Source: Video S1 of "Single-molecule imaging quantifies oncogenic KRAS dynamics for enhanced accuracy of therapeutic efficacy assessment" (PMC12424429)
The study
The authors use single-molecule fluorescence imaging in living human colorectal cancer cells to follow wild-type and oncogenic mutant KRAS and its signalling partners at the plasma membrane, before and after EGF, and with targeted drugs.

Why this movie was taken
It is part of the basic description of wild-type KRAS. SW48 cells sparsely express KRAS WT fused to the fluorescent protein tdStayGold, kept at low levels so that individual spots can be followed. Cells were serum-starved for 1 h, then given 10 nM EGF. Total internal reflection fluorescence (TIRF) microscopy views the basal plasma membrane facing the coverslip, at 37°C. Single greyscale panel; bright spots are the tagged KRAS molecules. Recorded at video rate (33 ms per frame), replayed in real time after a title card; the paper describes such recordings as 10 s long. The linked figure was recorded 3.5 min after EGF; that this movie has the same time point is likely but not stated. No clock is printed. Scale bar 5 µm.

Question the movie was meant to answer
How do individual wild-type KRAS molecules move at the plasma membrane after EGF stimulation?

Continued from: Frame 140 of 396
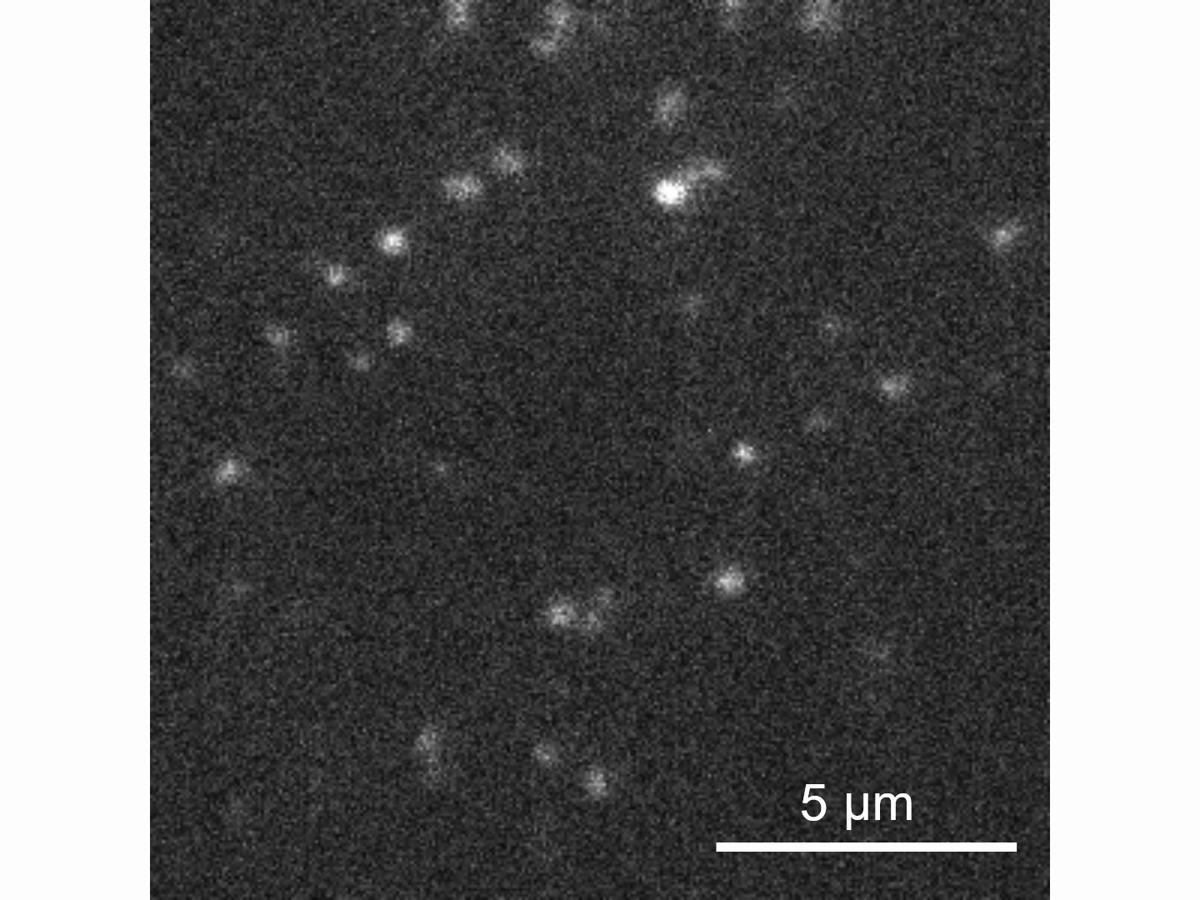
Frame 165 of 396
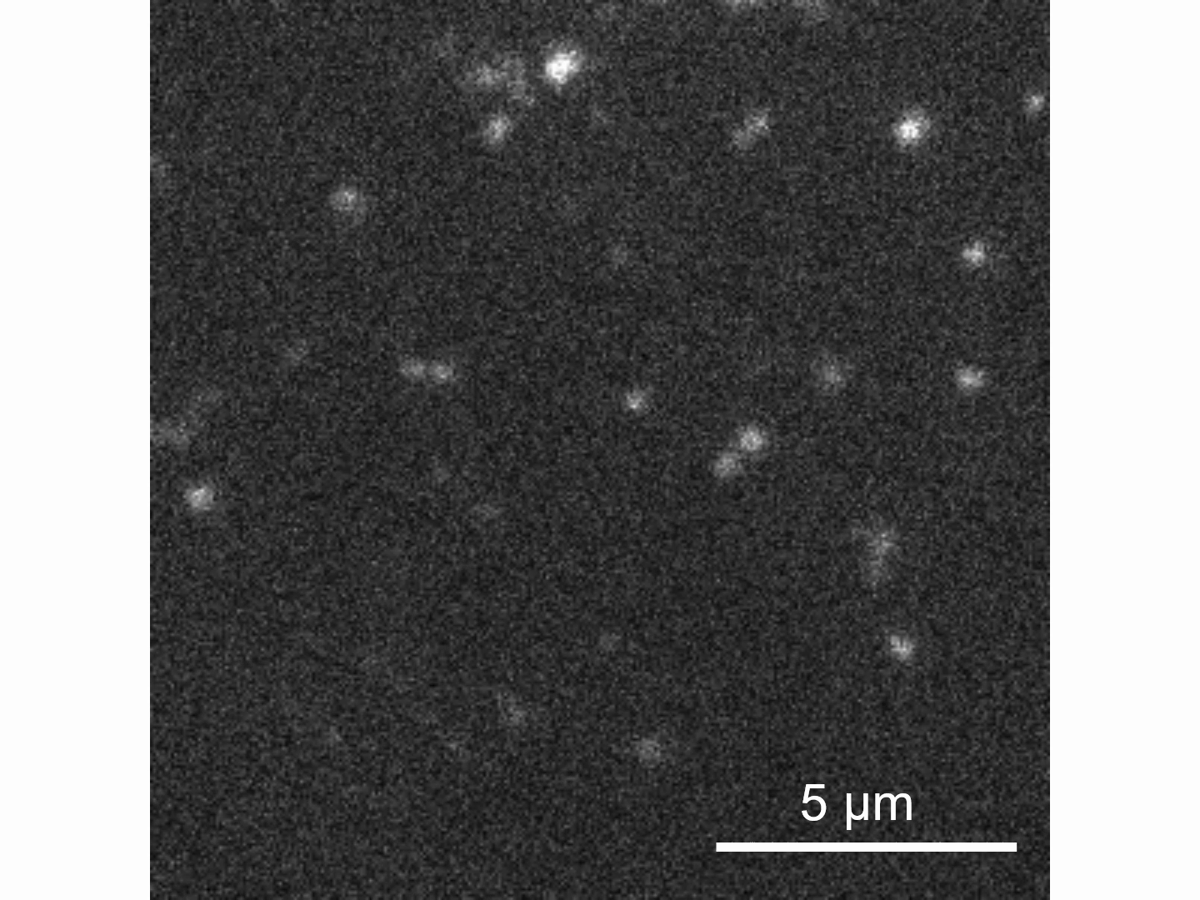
Wild-type KRAS is held at several sites during this 0.83 s. Right of centre, a compact spot stays within about 0.4 µm for 0.7 s, when free diffusion at 1 µm²/s would carry it about 1.7 µm. It shifts slightly as it stays, so a small confining domain or a slow-moving partner fits better than a rigid anchor. By the end, two molecules about 0.6 µm apart straddle the site, so which one was held is unclear.

Tighter holds are dimmer. A very weak signal left of centre keeps within about 0.05 µm through the whole interval, and another appears at the lower left partway through and then stays equally still for about 0.6 s. The first has only about a fifth of the usual brightness, so it may be KRAS on one poorly lit fluorophore or a different immobile emitter.

Elsewhere KRAS keeps mixing. The upper-left row breaks up within about 0.13 s, and from about 0.4 s molecules occupy the formerly sparse central patch, so that membrane is accessible and chance or a short-lived obstacle explains it best. The bright upper-centre object gives way within 0.13 s to dimmer, partly separate signals: the presumed assembly came apart, or fluorophores bleached.

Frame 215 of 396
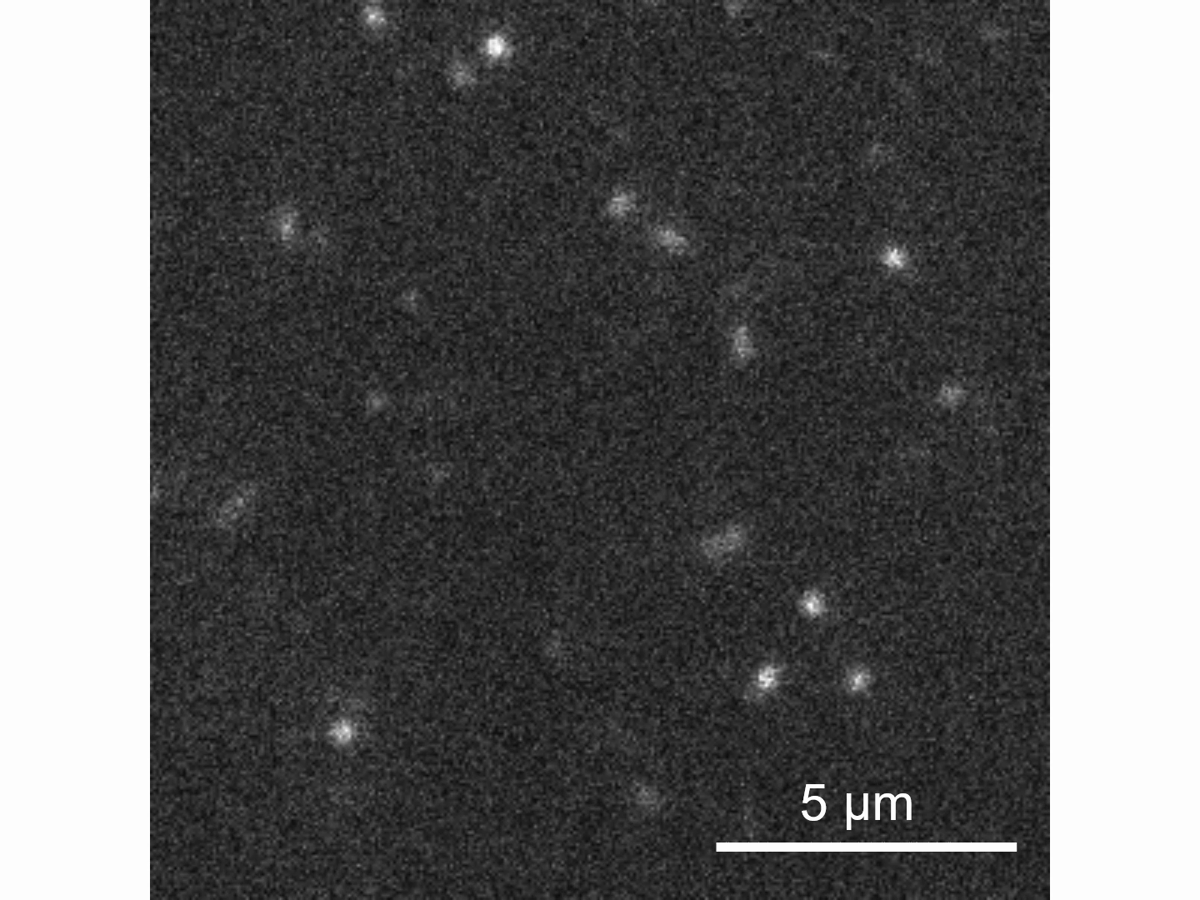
Wild-type KRAS keeps exchanging and mixing across the inner leaflet over this 1.7 s, while a few sites hold it for much longer than free diffusion allows. The hold right of centre ends: within 0.27 s the two molecules at that site lie about 1.3 µm apart.

Near the left end of the scale bar, a faint KRAS signal appears at one site, stays within about 0.15 µm for roughly 0.5 s and then flickers there for another half second. Near the top edge another keeps within about 0.2 µm for 0.75 s. Either single trapped molecules dim and recover, or successive molecules visit the same partner or small domain. The still signal at the lower left persists for about another 0.5 s and is then lost, while the very weak one left of centre never leaves its place.

Upper-left KRAS becomes crowded, includes one very bright object at about 0.8-1.1 s, then thins out, so the enrichment is transient. The number of visible molecules holds near 30-38 for 1.1 s and then falls to about 26, through departures, bleaching or both.

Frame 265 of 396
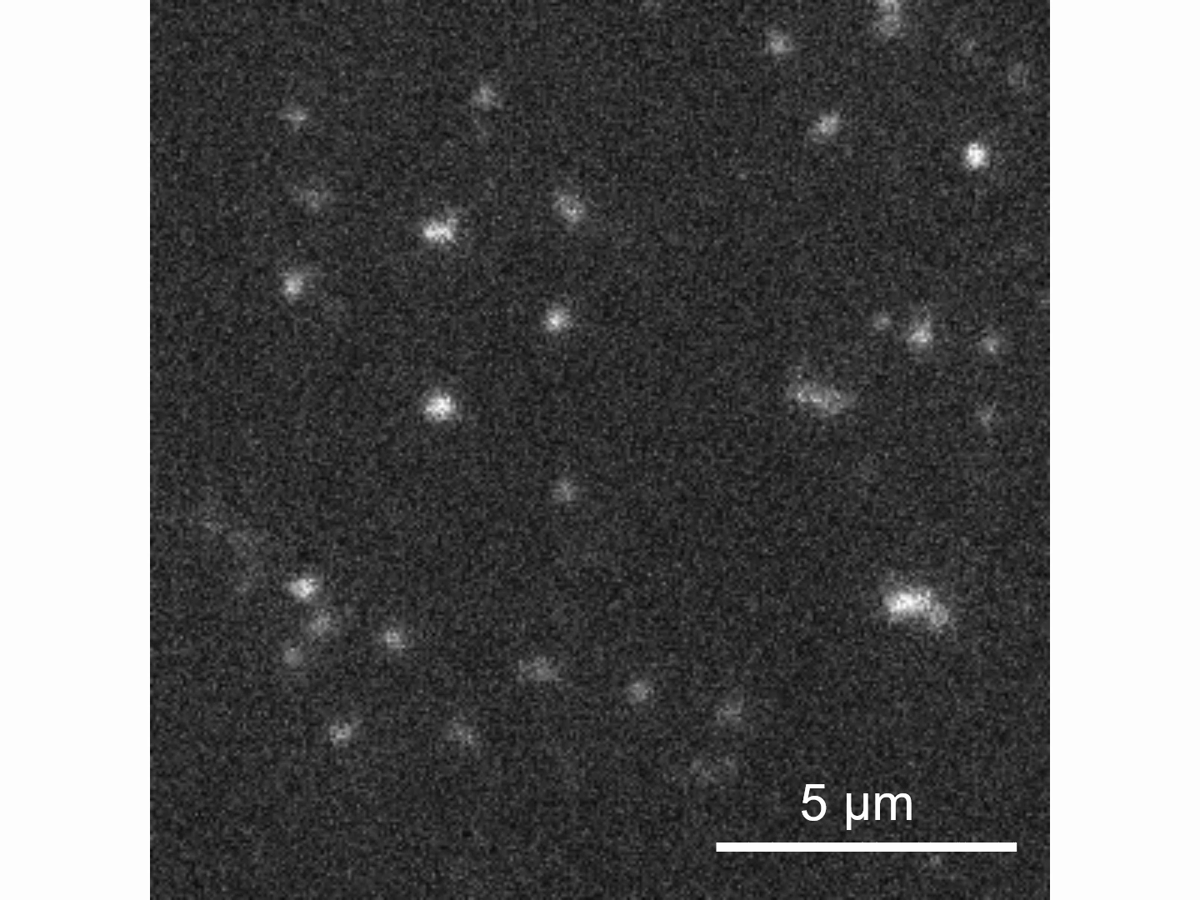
Wild-type KRAS keeps turning over and redistributing on the inner leaflet during these 1.7 s. The number of visible molecules rises from about 26 to 37. Midway slightly more of them lie in the right half, by the end the halves are equal. Since bleaching alone cannot add molecules, fresh ones must be landing from the cytosol, diffusing in from outside the field or turning on.

Holding persists alongside this mixing. Near the lower left corner, a compact molecule appears abruptly, stays within about 0.05 µm for 0.63 s, when free diffusion at 1 µm²/s would carry it about 1.6 µm, and vanishes abruptly. It lies apart from other molecules, so it may sit at the tip of a thin process or on the glass. Above the right end of the scale bar, a KRAS signal stays loosely confined for about 1 s, moving mostly along one axis. The very weak fixed signal left of centre disappears in one step, as expected for bleaching of a single fluorophore. Near the end a dim central molecule settles within about 0.05 µm for 0.2 s.

A very bright, 1.2 µm-long signal then appears above the scale bar. Several KRAS molecules probably overlap there, but whether they bind each other cannot be told from one moment.

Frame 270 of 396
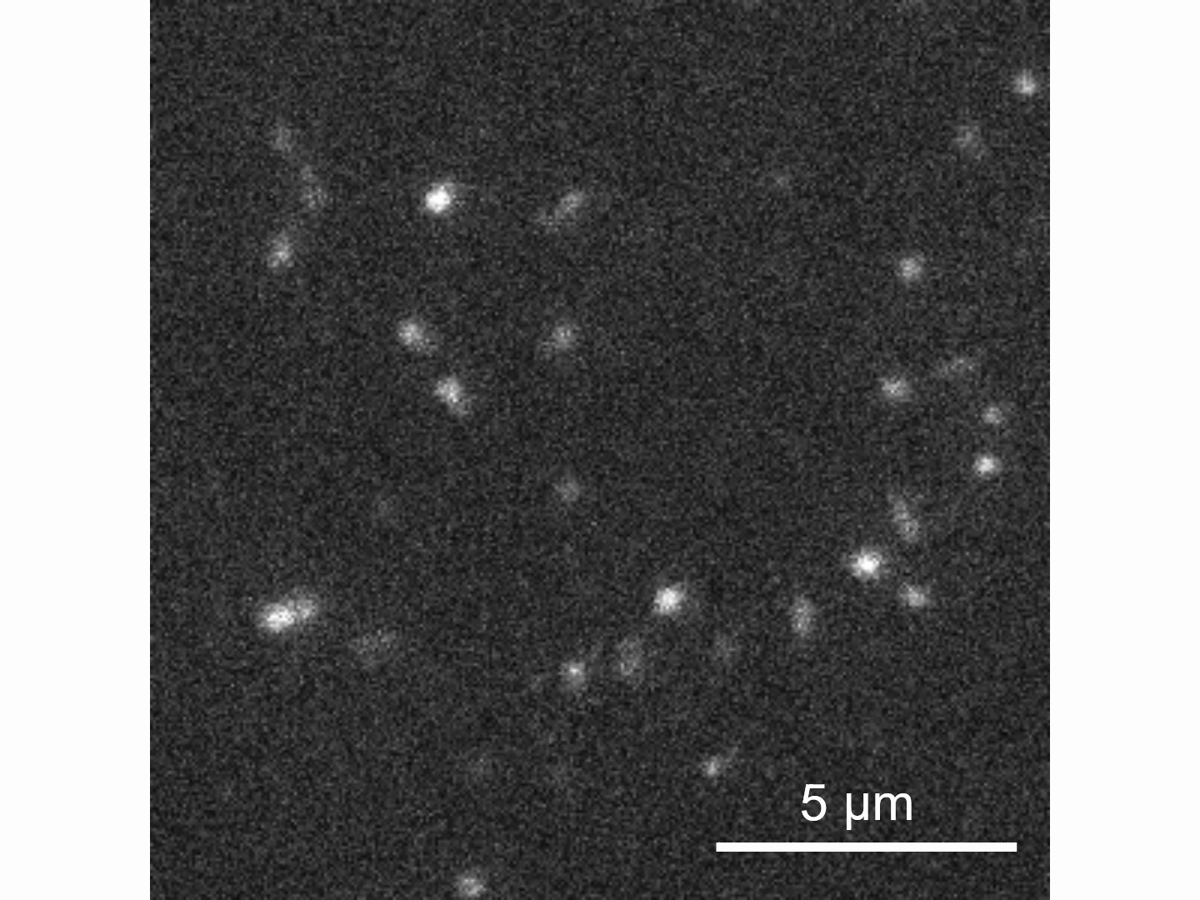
Wild-type KRAS shows here that its brightest signals can be several molecules meeting briefly. The long, very bright object above the scale bar stays blurred together for about 0.07 s, then resolves within the next 0.07 s into a compact central molecule and three neighbours 1-1.4 µm away. This supports overlap of several molecules and argues against a tightly bound cluster, although a loose assembly or shared domain that lets go would look the same. The leftmost neighbour may have been leaving earlier or only passing by.

Left of centre, one bright spot likewise becomes two within a frame, and they end about 1.2 µm apart, while near the left edge two molecules about 1 µm apart come together and still overlap after 0.07 s.

Among these movers, the dim central molecule stays within about 0.05 µm for the full 0.17 s, bringing its hold to almost 0.4 s, when free diffusion at 1 µm²/s would carry it about 1.2 µm. A bound partner or tiny domain probably holds it. A brighter one near the right margin has also settled within about 0.05 µm, so KRAS is trapped locally while nearby molecules roam.

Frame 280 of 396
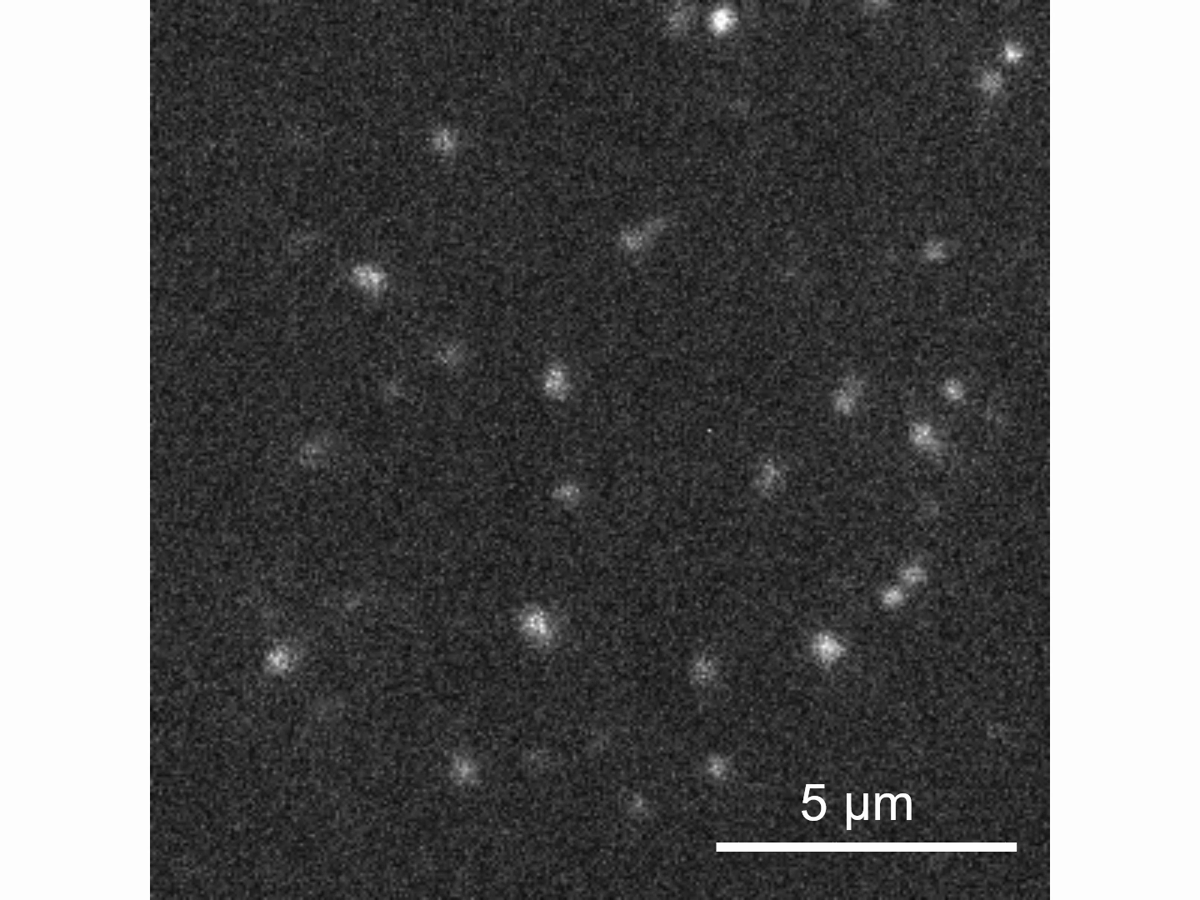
Wild-type KRAS is held at several separate membrane sites over this 0.33 s while other molecules keep roaming. The dim central molecule remains within about 0.1 µm, extending its hold to roughly 0.7 s, when free diffusion at 1 µm²/s would carry it about 1.7 µm. Another, just above the left end of the scale bar, is equally still throughout, and a brighter one near the right margin keeps within 0.05 µm for the first 0.23 s before it is lost. They probably sit with a slow-moving partner or in a tiny domain, although their GTP state is unknown.

Release also shows: above the held central molecule, a brighter one stays within about 0.2 µm for 0.13 s, smears, then lies about 0.8 µm away 0.07 s later, though so short a pause can be chance. Between it and the right-hand group, a dim molecule appears with no neighbour within about 1.3 µm, probably a landing from the cytosol.

Near the left edge, the merging pair condenses into one very bright spot, then breaks into dimmer signals within a frame, fitting a brief encounter better than a stable dimer, with bleaching possible.

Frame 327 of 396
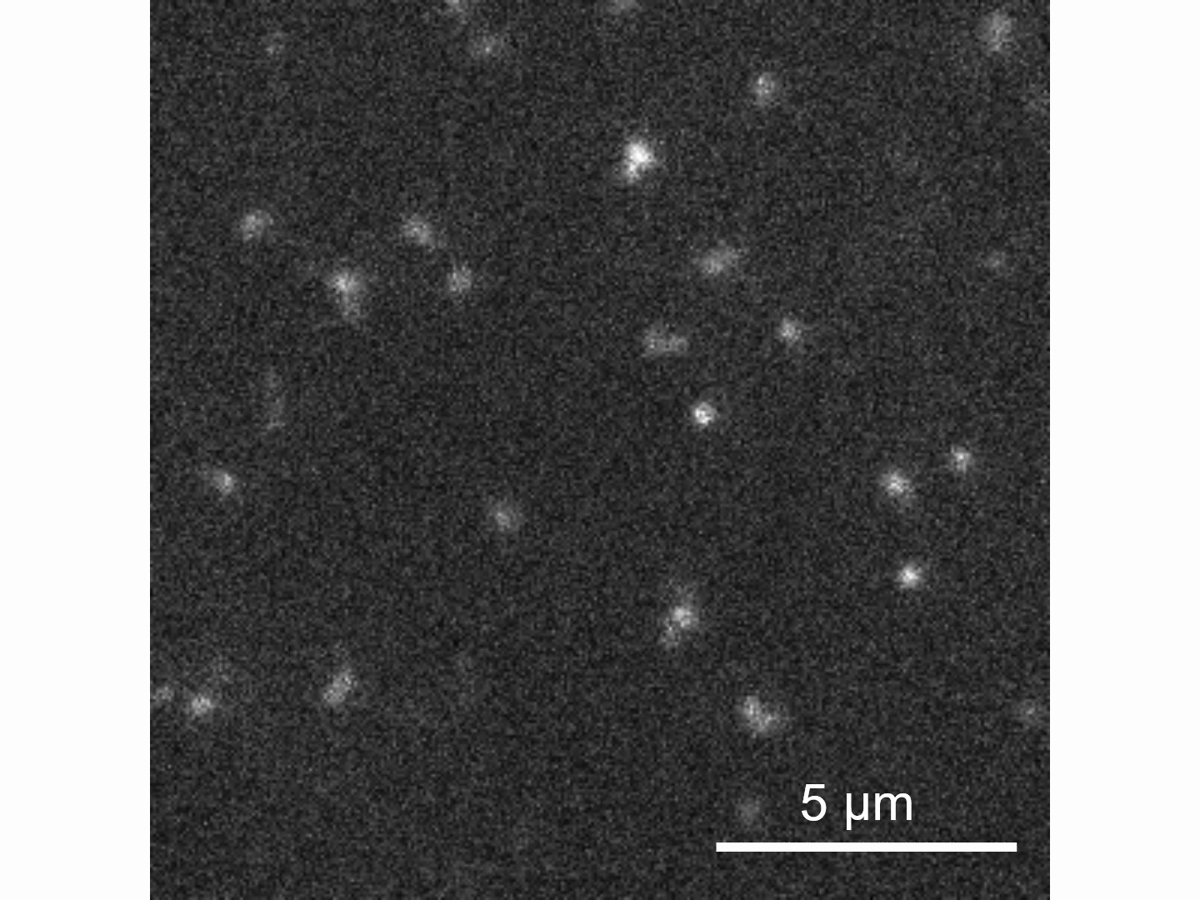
Wild-type KRAS gives up the two long holds and settles at another site, so trapping is local and temporary. Over this 1.6 s, the dim central molecule leaves within about 0.25 s: having kept its site for about 0.95 s in all, it lies 0.6 µm away one frame later. The one above the left end of the scale bar stays within about 0.1 µm for 0.5 s more, making its hold about 1 s. It doubles in brightness for a moment, perhaps as a second molecule passes, then fades in place, so it unbound or bleached rather than moving off.

On the right, three KRAS neighbours keep their arrangement over the last 0.27 s. The outermost shifts only about 0.1 µm, while free diffusion at 1 µm²/s would carry it about 1 µm. Signals near the lowest recur within about 0.6 µm for 0.8 s. One loosely confined molecule or successive visitors to a small domain or partner would fit.

Elsewhere compact and drawn-out signals keep redistributing. Visible molecules dip from about 35 to 28 around 1.2 s and recover to about 33 by the end, so replenishment roughly offsets unbinding and bleaching.

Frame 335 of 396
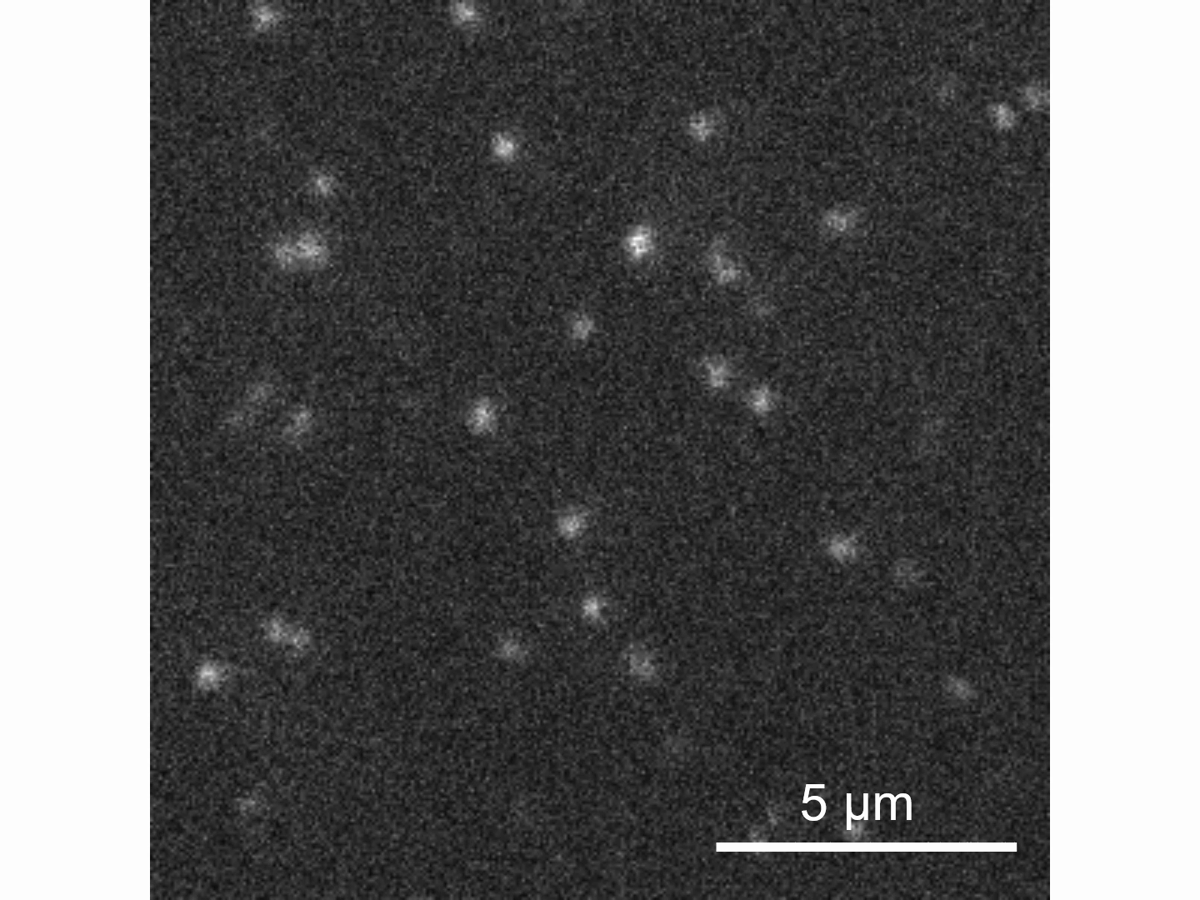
Wild-type KRAS molecules that looked like a settled trio at the right are released separately, so each was probably held independently rather than within one shared complex. The lowest stays within about 0.1 µm for the full 0.27 s, when free diffusion at 1 µm²/s would carry it about 1 µm. It dims sharply in place near the end, fitting loss of one of its two fluorophores, though a replacement visitor is possible. The outermost keeps its site for about 0.13 s, then fades and is gone by 0.23 s, through unbinding or bleaching. The middle one jitters over about 0.5 µm, then appears to move 1.2 µm within 0.07 s, as if released.

The very bright upper-centre object stretches and condenses repeatedly, then dims; the bright molecule below it at the end comes instead from a separate, drawn-out signal. In the lower centre, one blurred signal resolves into two KRAS molecules that end about 1.2 µm apart, again favouring brief overlap over stable pairing.

